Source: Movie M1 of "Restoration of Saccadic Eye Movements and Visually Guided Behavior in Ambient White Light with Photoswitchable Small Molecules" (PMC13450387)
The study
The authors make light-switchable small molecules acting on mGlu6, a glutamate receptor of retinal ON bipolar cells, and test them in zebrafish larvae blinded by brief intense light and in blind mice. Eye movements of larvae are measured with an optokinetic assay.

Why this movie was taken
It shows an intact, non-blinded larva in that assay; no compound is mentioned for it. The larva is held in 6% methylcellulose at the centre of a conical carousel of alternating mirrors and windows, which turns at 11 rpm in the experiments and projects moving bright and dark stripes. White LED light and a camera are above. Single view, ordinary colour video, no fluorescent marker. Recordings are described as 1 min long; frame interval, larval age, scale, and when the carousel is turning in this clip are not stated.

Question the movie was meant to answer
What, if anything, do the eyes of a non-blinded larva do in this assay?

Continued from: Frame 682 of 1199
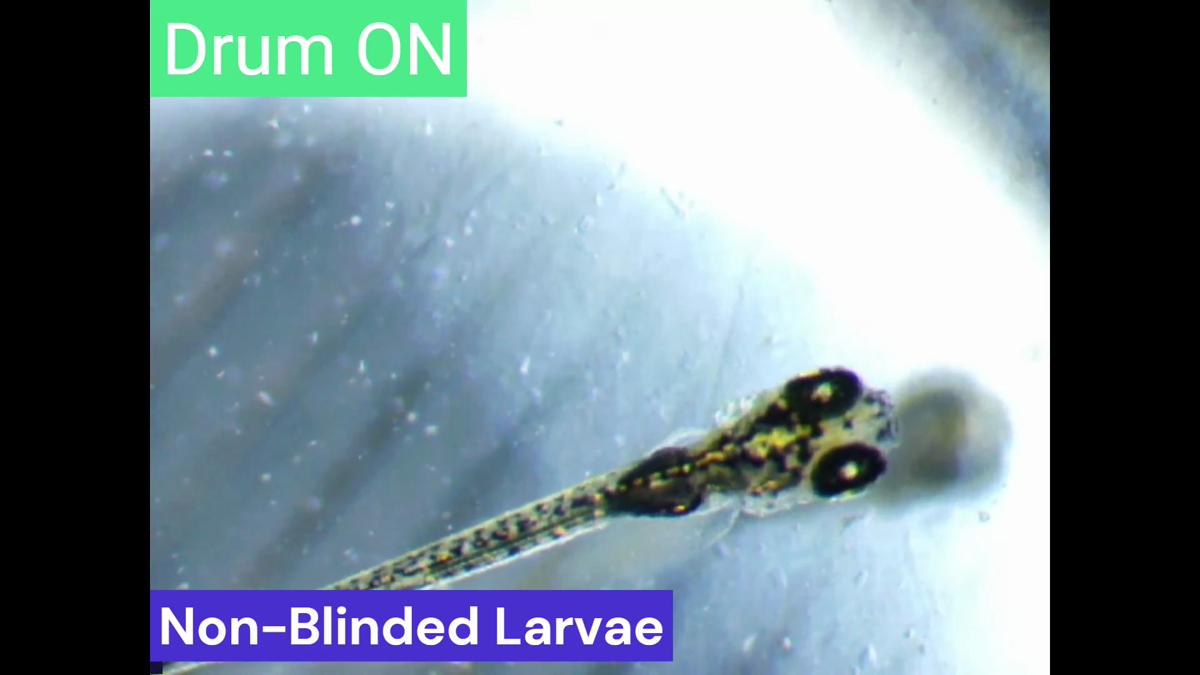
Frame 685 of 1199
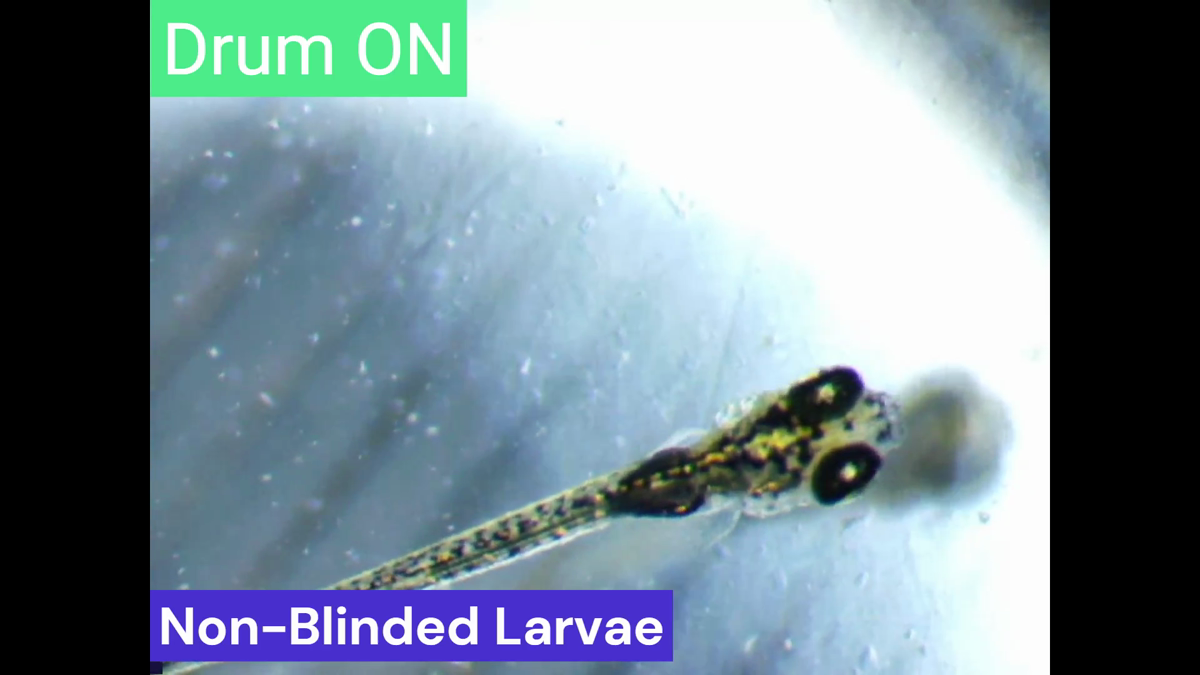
The intact larva ends the slow phase with another fast reset: both eyes snap to its left, the right eye's front swinging inward and the left's outward. Head and trunk keep their posture. The conjugate turn reaches about 13 degrees here, beginning modestly and then making its largest jump. This already reverses most of a drift that took seconds. If the clip spans a minute, it took about 0.15 to 0.2 s, with a peak of roughly 90 degrees per second or more.

Such speed fits a saccadic burst: hindbrain burst neurons probably drive the left lateral and right medial recti while the opposing muscles are inhibited. The jump starts with gaze near the body axis and carries it well to the left, so elastic recoil toward centre cannot explain it.

The eyes can evidently move faster than the drum's 66 degrees per second, so muscle strength and methylcellulose probably do not limit the sluggish tracking. Weak visual motion drive is likelier. The reset comes about 109 frames after the last, within the range of the earlier cycles.

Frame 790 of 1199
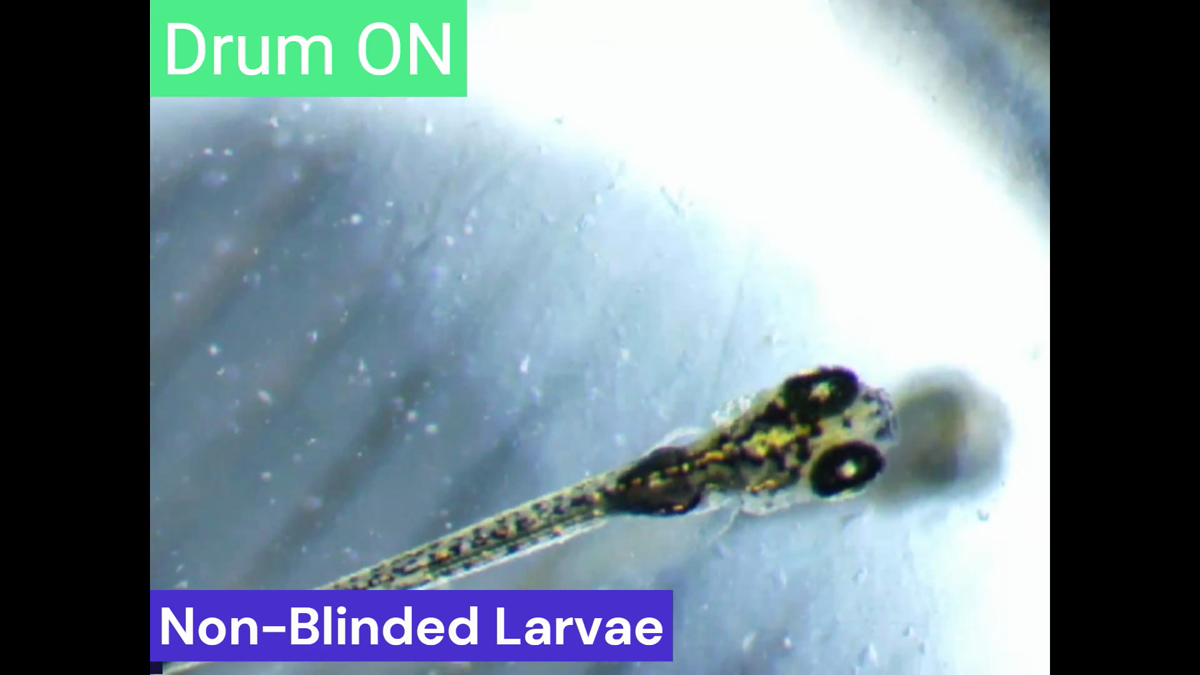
The intact larva finishes the last fast reset with a further 4 degrees of leftward turn, then makes another complete slow phase: both eyes turn smoothly toward its right by roughly 16 degrees, the right eye's front swinging outward and the left's inward. Head and trunk keep their posture, and no new reset appears. The drift nearly undoes the previous jump, so visual motion signals probably keep pulling the right abducens and left medial rectus pathways in one direction.

If the clip spans a minute, the drift took about 5 s, or 3 to 4 degrees per second, much as in earlier slow phases. Tracking therefore shows no clear build-up with continued stimulation. In other larval work, velocity storage, which sustains and builds eye speed in many older animals, is weak or immature; this would fit, but low gain at high stripe speed could suffice.

On that timing the drum would turn almost once. A once-per-turn visual cue could therefore help pace the resets, though the unequal cycles so far, about 108 to 168 frames, make strict locking unlikely.

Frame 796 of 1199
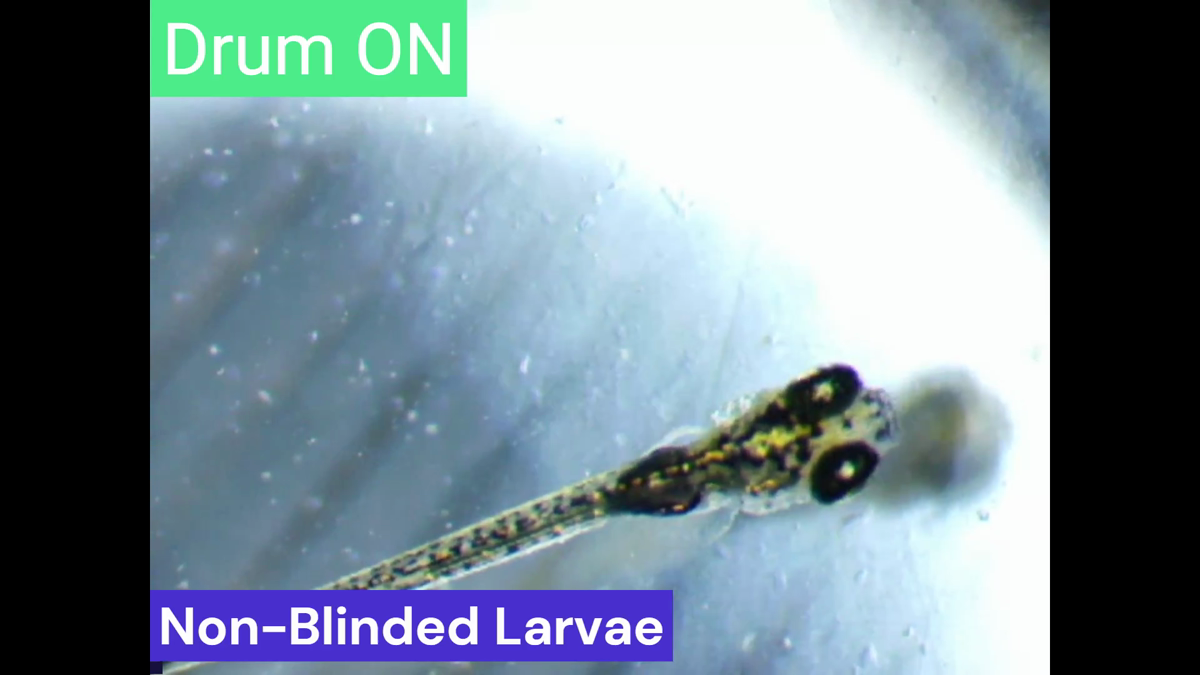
The intact larva ends the slow phase with another fast, conjugate reset to its left: the front of the right eye swings inward and that of the left outward, by roughly 11 to 15 degrees. The eyes move almost entirely within one or two frames, then settle with little further turn. If the clip spans a minute, the peak is at least about 130 degrees per second, against 3 to 4 for the preceding drift.

Gaze starts close to the body axis and ends well to the left of it. A jump away from centre again favours active burst drive to the left lateral and right medial recti over elastic recoil. The steady gaze afterwards suggests that hindbrain integrator neurons hold the new position before visual drive dominates.

The larva and its surroundings jolt together during this reset, but the earlier, similar jolts brought no reset, so the jolt is an unlikely trigger. The reset comes about 109 frames after the last, close to one drum turn if the clip spans a minute. Once-per-turn pacing is therefore possible, though a similar drift reaching a similar gaze position could explain it equally well.

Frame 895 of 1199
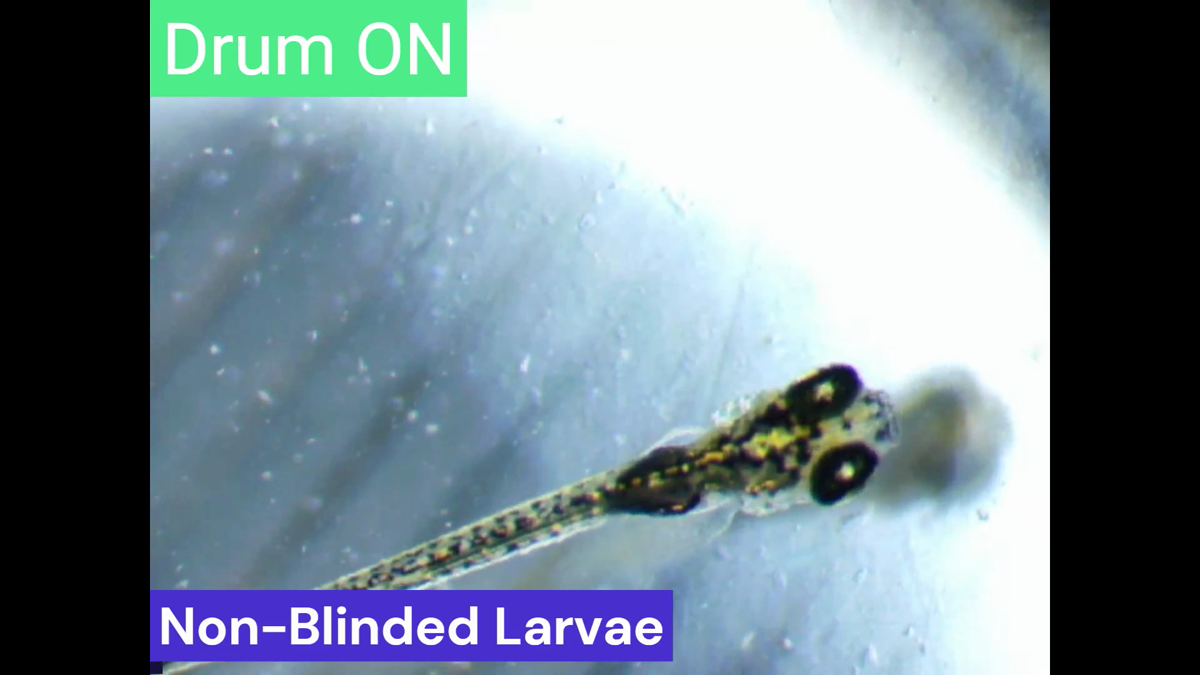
The intact larva completes another slow phase and reset. Both eyes drift toward its right by roughly 14 degrees, the right eye's front swinging outward and the left's inward, at a nearly constant speed. They then jump back to its left by about 18 degrees within about six frames and end a few degrees further left than they began. Head and trunk keep their posture.

Retinal motion signals probably keep rebuilding the rightward command, while hindbrain bursts return gaze to a similar starting position. The absence of late slowing gives no sign that elastic load on the eye muscles is holding the drift back.

This reset follows the last after about 91 frames, against about 109 for the two cycles before. If the clip spans a minute, that is about 4.6 s, less than one drum turn, so strict once-per-turn pacing is unlikely. The eyes turned back close to the body axis, so a stretched, eccentric eye is not needed to trigger the burst. Its timing may come partly from activity building up in the hindbrain, as shown for spontaneous saccades in other larval work (PMC8260785).

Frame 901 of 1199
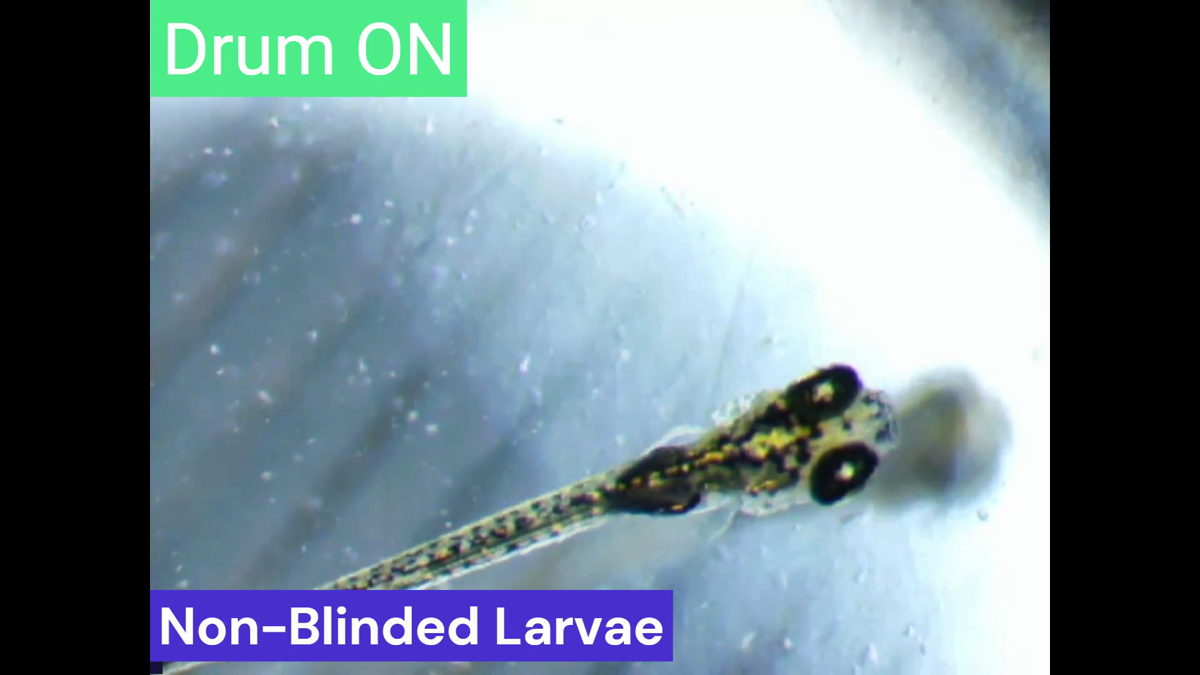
The intact larva shows almost no eye movement here: both eyes stay within about 1 degree of the orientation they reached after the last leftward reset, and head and trunk keep their posture. If the clip spans a minute, only about 0.3 s passed. A slow phase at the usual 3 to 4 degrees per second would turn the eyes about 1 degree, so tracking has probably resumed already, although a brief hold cannot be excluded.

The lack of a clear slip back toward centre tells us something about the reset: gaze stays where it was placed rather than springing back. Hindbrain integrator neurons probably sustain firing in the left abducens and right medial rectus pathways after the burst, although slow elastic drift could also go unnoticed over so short a time. The drum would turn about 20 degrees meanwhile, so the eyes are clearly not matching its speed.

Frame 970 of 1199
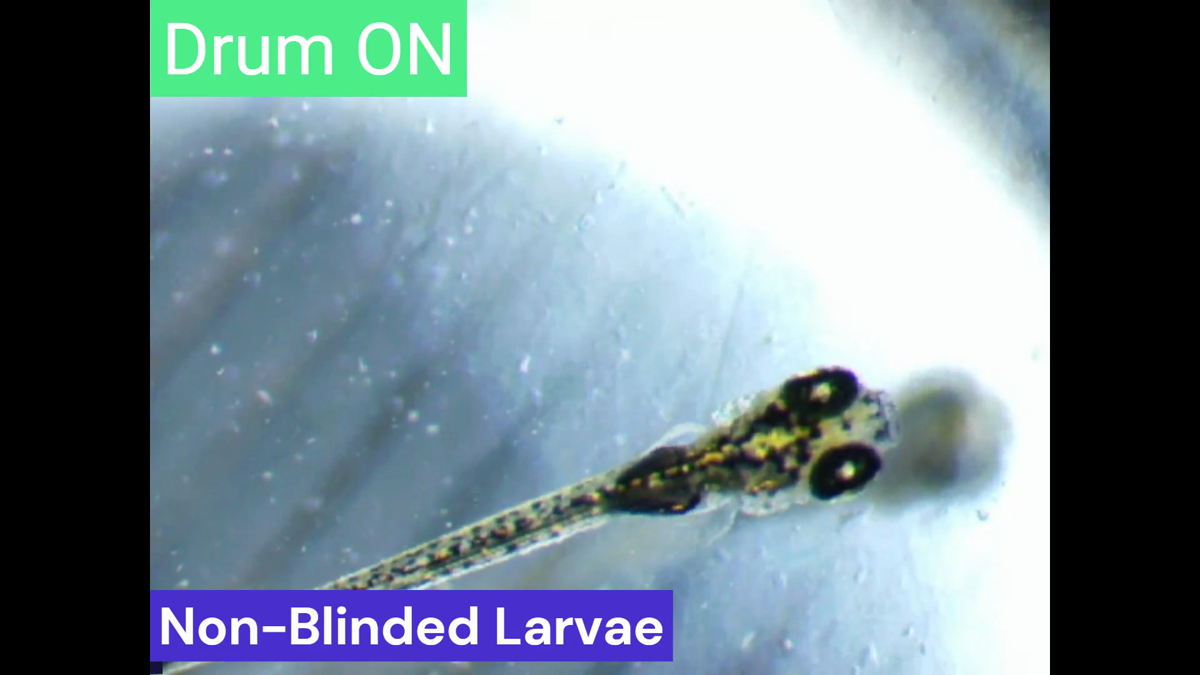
The intact larva tracks on after the brief near-stillness: both eyes turn smoothly toward its right, the front of the right eye swinging outward by about 10 degrees and that of the left inward by about 14. The drift is steady with no reset, and head and trunk keep their posture.

If the clip spans a minute, this took about 3.4 s, or 3 to 4 degrees per second, while the drum would turn about 225 degrees. The same speed as in the first cycles suggests that the pathway from retina to eye muscles is neither fatiguing nor adapting strongly over this short recording. In other larval work, slow-phase speed does fall during sustained stimulation (PMC6910917).

Repeated stripe passage probably keeps ON bipolar cells responding: in other vertebrate work, less glutamate on mGlu6 lets TRPM1 channels open and depolarise them. In zebrafish, ON bipolar cells also receive cone signals through the glutamate transporters EAAT5b and EAAT7 (PMC11288666), so these eye movements cannot be credited to mGlu6 alone.

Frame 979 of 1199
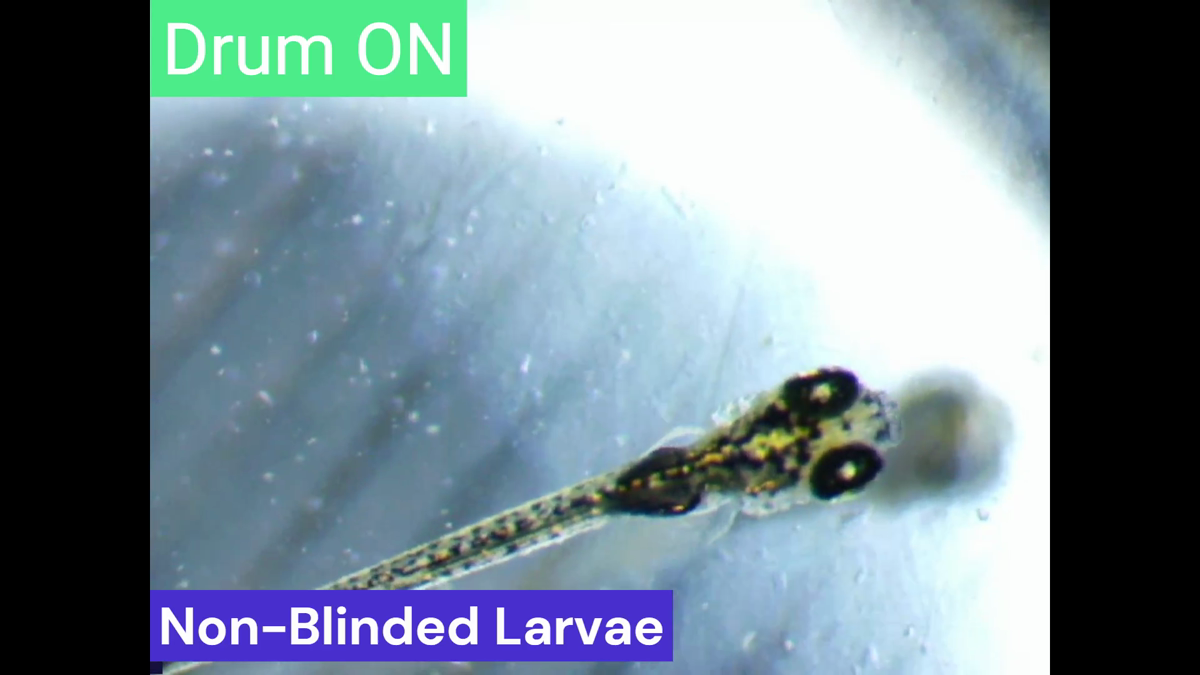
The intact larva adds only a degree or two of rightward turn in this short interval: the right eye's front moves outward by about 1 degree and the left's inward by about 2. No reset occurs, and the larva keeps its posture, apart from a brief jolt shared with its surroundings. If the clip spans a minute, only about 0.45 s passed, so a slow phase at 3 to 4 degrees per second would add just this much. Slow tracking has therefore probably continued unchanged.

Gaze has now drifted from well to the larva's left to nearly straight along the body axis. Holding still here would need little effort, but continued turning needs the right abducens and left medial rectus pathways to keep gaining on their opponents, probably under retinal motion drive. The current cycle has lasted roughly 95 frames since the last reset, about as long as the previous one, so gaze may be near the end of its slow phase, but no burst has yet fired.

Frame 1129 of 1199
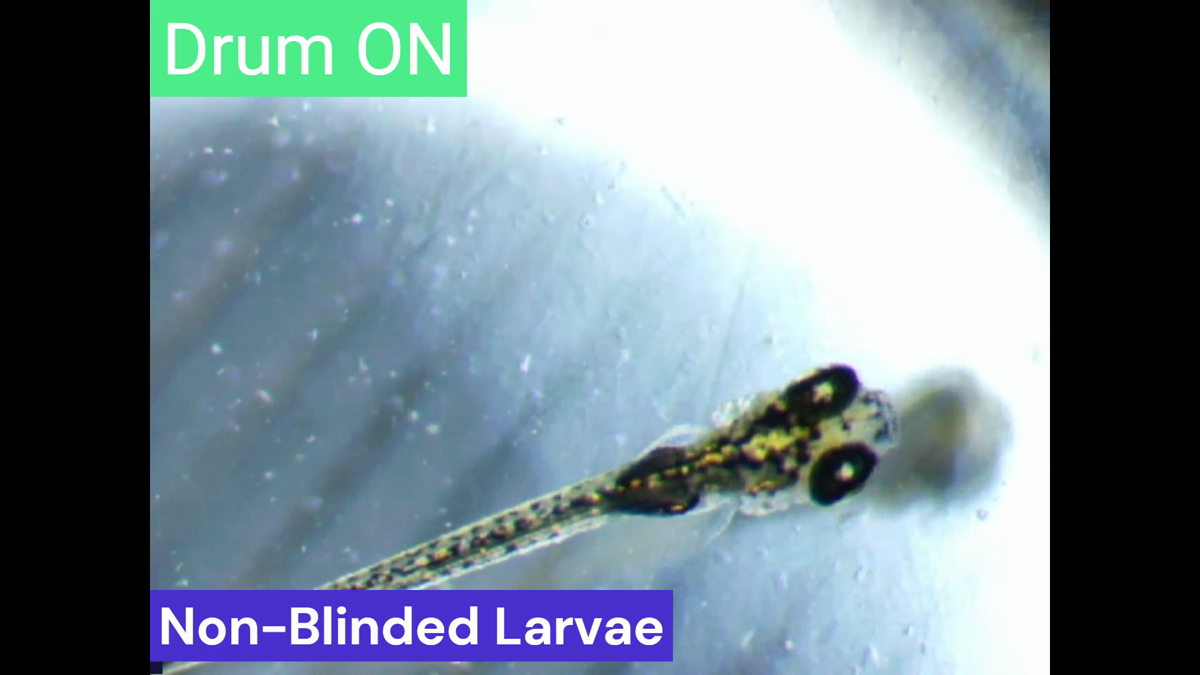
The intact larva fires the reset that the last note expected, makes one full slow phase, then resets again. Both eyes carry on rightward for about 20 frames and jump to its left by about 17 degrees within a few frames. They drift back rightward by roughly 18 degrees at a nearly constant speed, then jump left again by about 20. Head and trunk keep their posture.

Hindbrain bursts thus return gaze leftward again and again while retinal motion signals probably rebuild the rightward command each time. All nine resets seen so far go leftward, so undirected spontaneous saccades, which largely alternate in other larval work (PMC8260785), are an unlikely explanation.

These last two resets are about 115 frames apart, 5.8 s if the clip spans a minute, when a drum turn would take 5.5 s. Cycle lengths from about 91 to 168 frames still argue against strict locking to the drum. Resets start anywhere from near the body axis to about 12 degrees right of it, so a fixed gaze limit does not set their timing either; a variable build-up in the hindbrain remains possible.

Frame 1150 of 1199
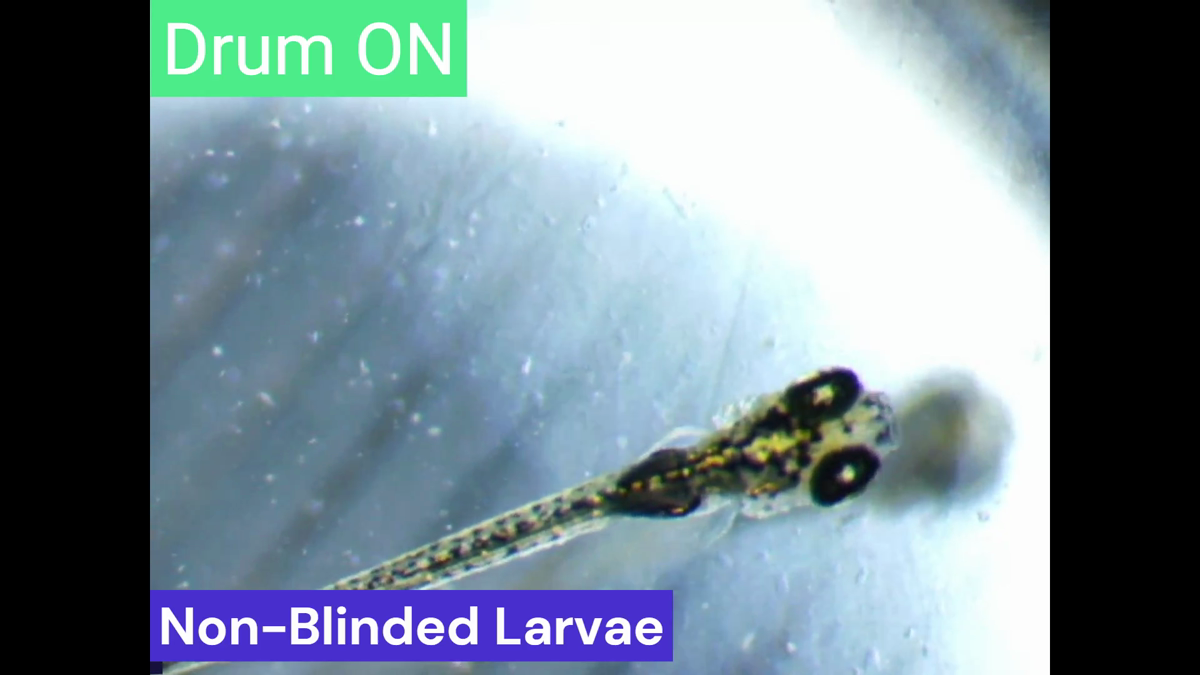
The intact larva begins another slow phase after the latest leftward reset, with gaze turning gradually toward its right. The front of the right eye swings outward and that of the left inward by about 4 degrees each. No reset interrupts the drift. At the very end the larva starts to shift together with the particles around it, so the whole preparation is being jolted and the larva is probably not swimming.

Retinal motion signals through the pretectum probably again recruit the right abducens and left medial rectus pathways. If the clip spans a minute, this took about 1 s, so both eyes turned at close to the usual 3 to 4 degrees per second, while the drum turned about 70 degrees.

Gaze is still well to the larva's left, where elastic tissue would also pull the eyes toward centre. Earlier drifts kept much the same speed as they neared centre, and the first ones beyond it, so recoil is probably a minor part of the movement.

